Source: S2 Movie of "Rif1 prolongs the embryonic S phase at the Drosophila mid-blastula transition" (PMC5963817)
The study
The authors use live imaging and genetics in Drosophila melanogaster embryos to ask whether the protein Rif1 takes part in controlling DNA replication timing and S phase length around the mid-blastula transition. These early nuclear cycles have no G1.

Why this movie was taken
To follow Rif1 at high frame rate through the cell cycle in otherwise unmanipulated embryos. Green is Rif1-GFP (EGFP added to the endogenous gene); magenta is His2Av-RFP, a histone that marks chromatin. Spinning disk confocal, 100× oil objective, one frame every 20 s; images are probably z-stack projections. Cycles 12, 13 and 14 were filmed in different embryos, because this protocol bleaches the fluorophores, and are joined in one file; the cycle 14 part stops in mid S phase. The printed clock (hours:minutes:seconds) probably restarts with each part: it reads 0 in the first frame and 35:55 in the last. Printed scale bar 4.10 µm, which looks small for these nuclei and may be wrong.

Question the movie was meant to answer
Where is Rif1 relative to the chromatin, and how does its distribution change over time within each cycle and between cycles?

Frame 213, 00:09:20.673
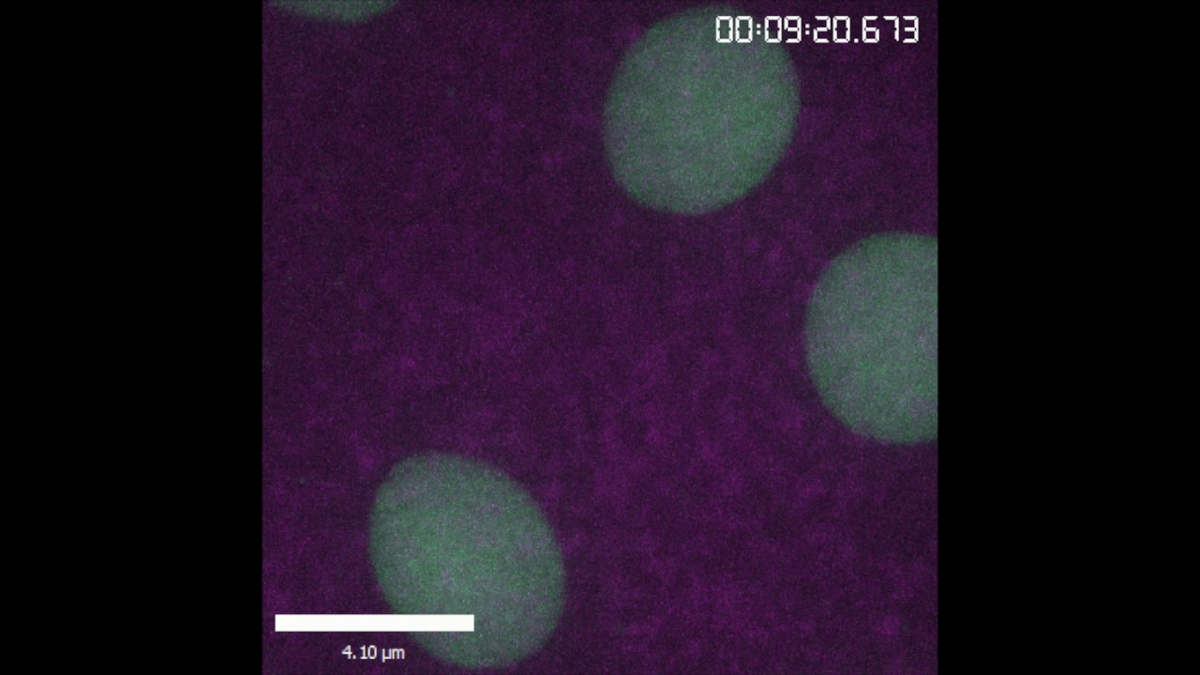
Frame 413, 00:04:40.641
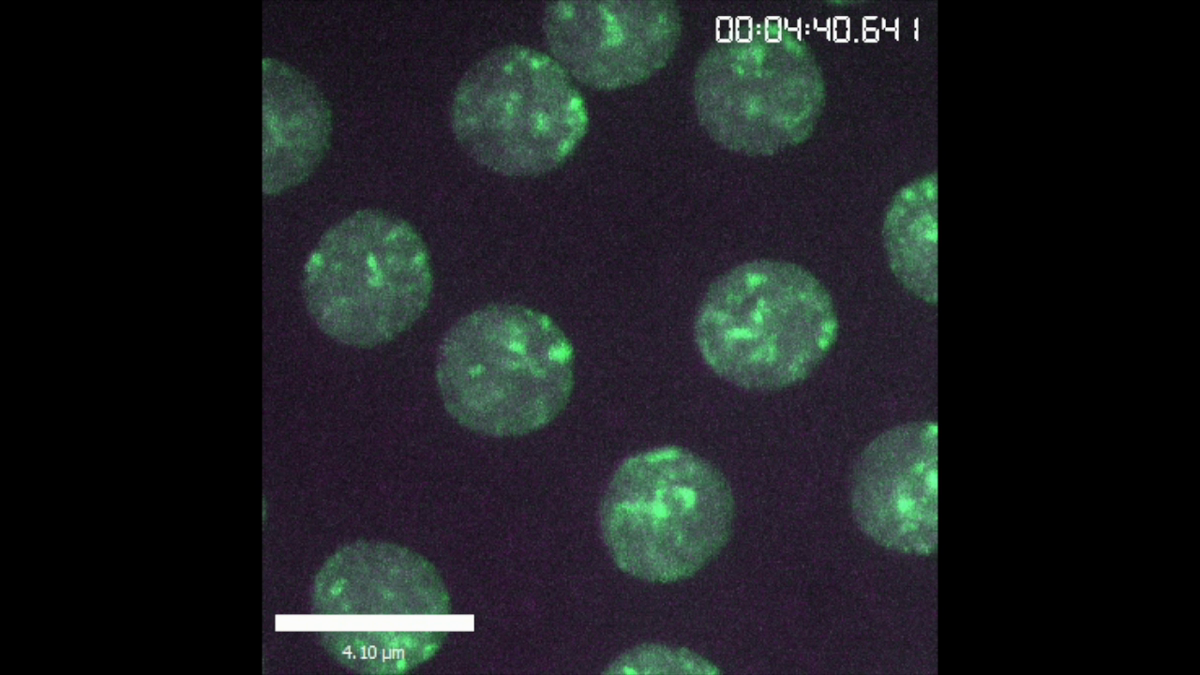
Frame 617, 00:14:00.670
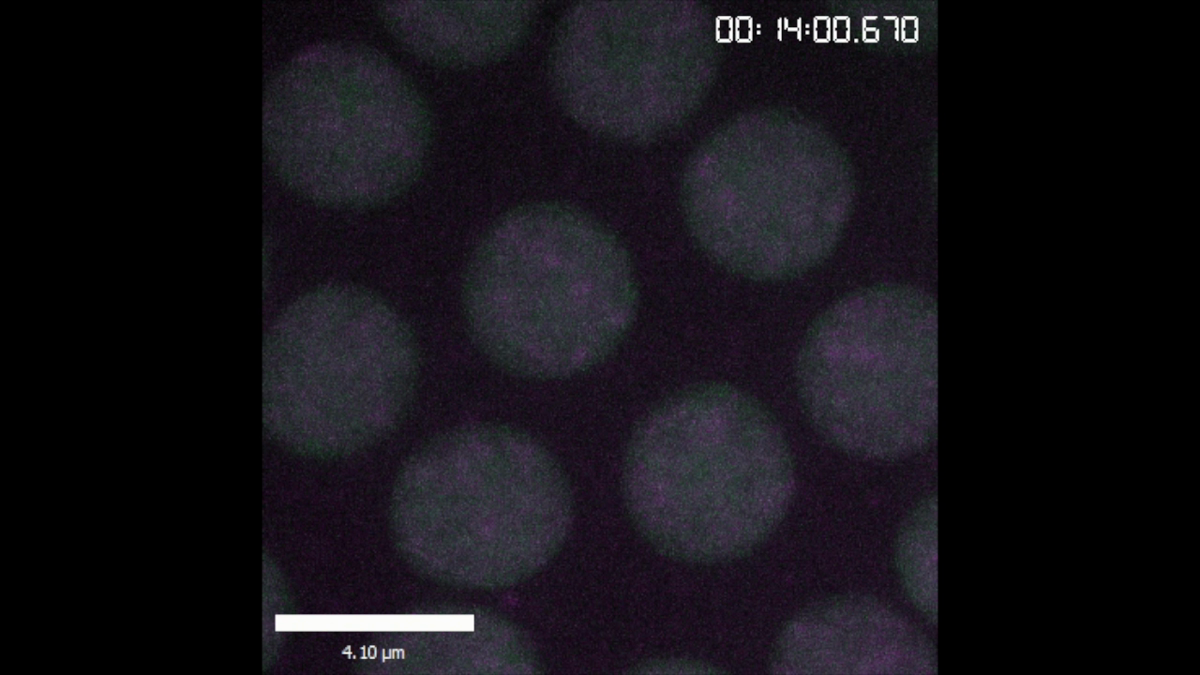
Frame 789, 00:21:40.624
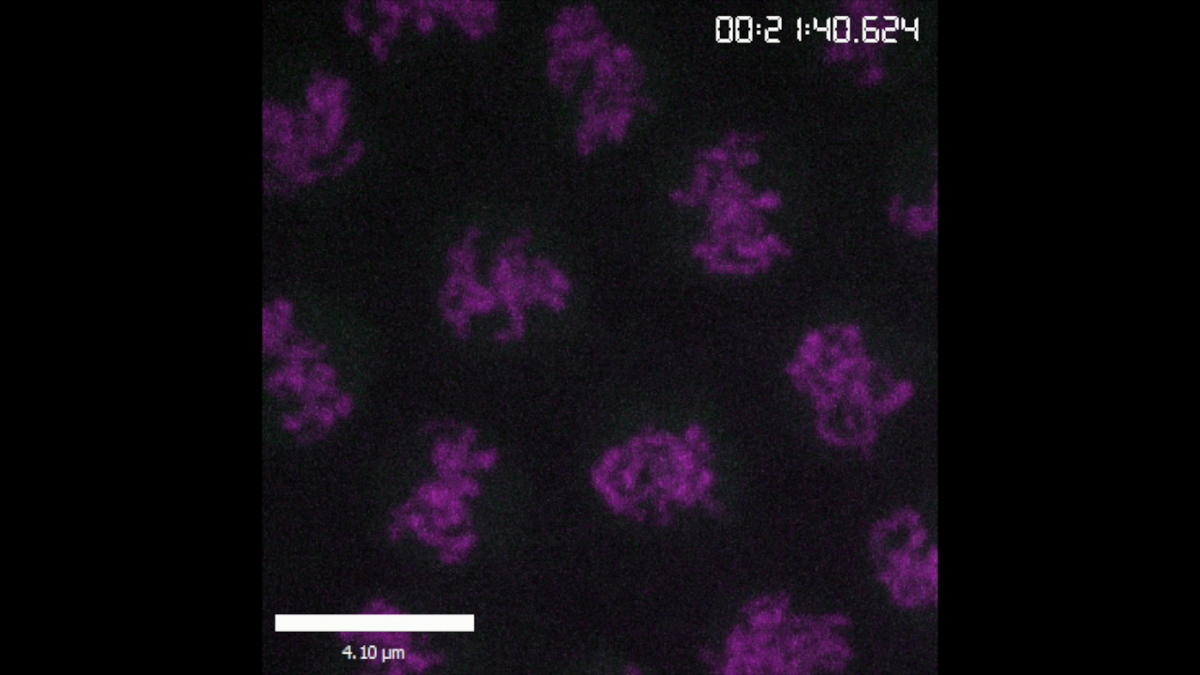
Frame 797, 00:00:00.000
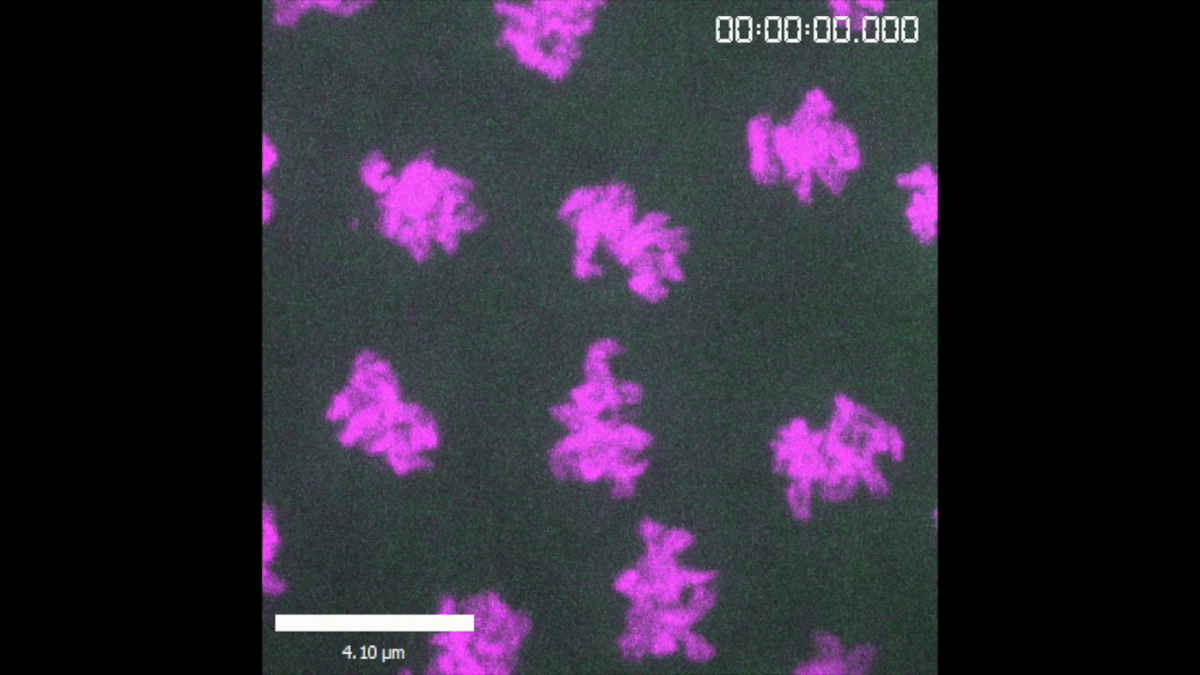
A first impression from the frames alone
Rif1 loads by a shared switch but is released on a private schedule, and heavily loaded nuclei may hold it longest. Seen: Rif1 appears on all daughters within one or two 20 s samples. At 10:40 one nucleus still has several bright foci while neighbours in the same cytoplasm have almost none. Nuclei with the strongest foci at 4:40-6:40, toward the right and lower part of the field, also seem to be among the last to clear. Inference: loading follows a common cytoplasmic signal, such as falling Cdk1, whereas release depends on something local, such as the amount of Rif1-PP1 bound or the kinase activity inside each nucleus. A relation between initial load and retention would suggest a dose-dependent timer. Depth or embryo curvature could produce part of the gradient.

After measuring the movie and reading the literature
Rif1 spots leave singly; nuclear timer not shown
In one fly embryo, neighbouring nuclei load the replication inhibitor Rif1 almost together and lose the last bright spots over about a minute and a half, but in the eight nuclei measured this spread was no larger than expected from spots that each let go at their own time, and it was not clear that more heavily loaded nuclei hold Rif1 longer.

Drosophila nuclei in cycle 13 share a cytoplasm, so a protein that loads together but leaves each nucleus on its own schedule would point to a timer inside the nucleus. The first reader saw that in Rif1, and suspected that heavier loading delays release. The tests that would settle this (3D intensity, depth correction, altered Rif1 dosage) cannot be run on this flat display movie of one embryo.

Loading is nearly simultaneous: half-rise times in 9 of 9 nuclei span about 13 s, less than one 20 s sample. Release is wider: 10.5 to 12.15 min in eight nuclei, with seven of eight inside 0.9 min. The row nucleus is the last, as reported. The "nearly cleared" one is cut by the image edge from about 7:20; what stays in view does fade early, so cropping probably exaggerates the contrast without creating all of it.

Is the schedule private to the nucleus? Foci in each of the eight nuclei disappear at different times, scattering by about 0.9-1.5 min. Nuclear averages differ by less. Nucleus identity explains 7-18% of the variance, where shuffling gives 10-14%. Individually timed foci are therefore enough to make nuclei clear a minute apart. Eight nuclei cannot exclude a small nuclear component, and two likely sister pairs that clear close together would fit one.

Does load predict retention? Early load gives correlations from +0.68 to -0.21, and of either sign without the cropped nucleus. Mean focus contrast trends with later release (0.6-0.8), which speaks against my reading, but on eight points and many tests. In a different embryo, 13 nuclei show no relation. Brighter foci outlast fainter ones within nuclei, but a good part of this comes from the detection threshold. Near-saturated pixels and channel mixing limit every load measure.

The source paper reports that different foci disappear at different times and shows it from this movie in Fig 1F; Cdk1 activity alters focus lifetime. The dose-dependent timer was later shown by lowering or trapping Rif1 (PMC9245680). The reader's mechanism is thus sensible and published, but these nuclei do not demonstrate it.

Verdict: the spread at 10:40 is real but modest and not demonstrably a property of whole nuclei; the dose claim is not supported; cause is untested. One unexplained lead is a single dim corner nucleus in the first supplementary movie that keeps bright foci minutes after its neighbours.

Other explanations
1. Nucleus-private timing by local Rif1-PP1 dose (about 15%). For: mean-contrast trends above; Rif1 dose does set release time in published manipulations. Against: early load does not predict release without n5; absent in S1; no significant excess variance between nuclei. Needed and not possible here: 3D intensity with depth correction, more nuclei, altered dosage.
2. Edge cropping, depth or curvature as the main cause of n5's earliness and the load gradient (about 15%). For: n5 has lost roughly a quarter of its area to the edge; upper-left nuclei are dimmer. Against: foci still in view in n5 fade early, and normalised contrast keeps it first (10.65 min).
3. Mitotic-wave offset (about 5%). For: could be inherited. Against: onset spread about 13 s; position explains 10-29% of release times with a plane fitted to 8 points, about what three parameters give by chance.
4. Bleaching or saturation as the cause of focus loss: rejected, because nucleoplasm stays visible while foci vanish at different times in the same nucleus.

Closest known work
PMC9245680 (opened, keyword passages; PNAS 2022): self-stabilising Rif1-PP1 hubs. Rif1 concentration sets the timing of its own dissociation (fewer doses, or a graded JabbaTrap within one embryo, advance loss); DDK opposes it; peak intensity follows the brightest and most persistent foci. Same: the dose-dependent timer the first reader proposed. Differs: shown by manipulation in cycle 14, not natural variation among neighbouring cycle-13 nuclei. What is left as new is only that natural variation, which is not established here.
PMC5963817 (source, opened): focus-by-focus loss, Cdk1 and Cdc7 control.
PMC3989773 (abstract only): Rif1-PP1 counteracts DDK.

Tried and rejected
First tracking failed because the field drifts about 180 px right and back; redone with a drift search. Focus tracking at contrast 0.35 rejected: late noise peaks reach 0.41-0.54; 0.7 and 1.0 used. Within-nucleus rho of about 0.6 not used as evidence for a timer because a fixed threshold favours bright foci. Rho 0.90-1.00 among uncut nuclei not relied on: 4-5 points, same bias. End-of-cycle condensation order judged by eye only, not used. His2Av depth correction rejected for channel mixing. One S1 corner nucleus was too cut by the frame to track and is outside the 13.

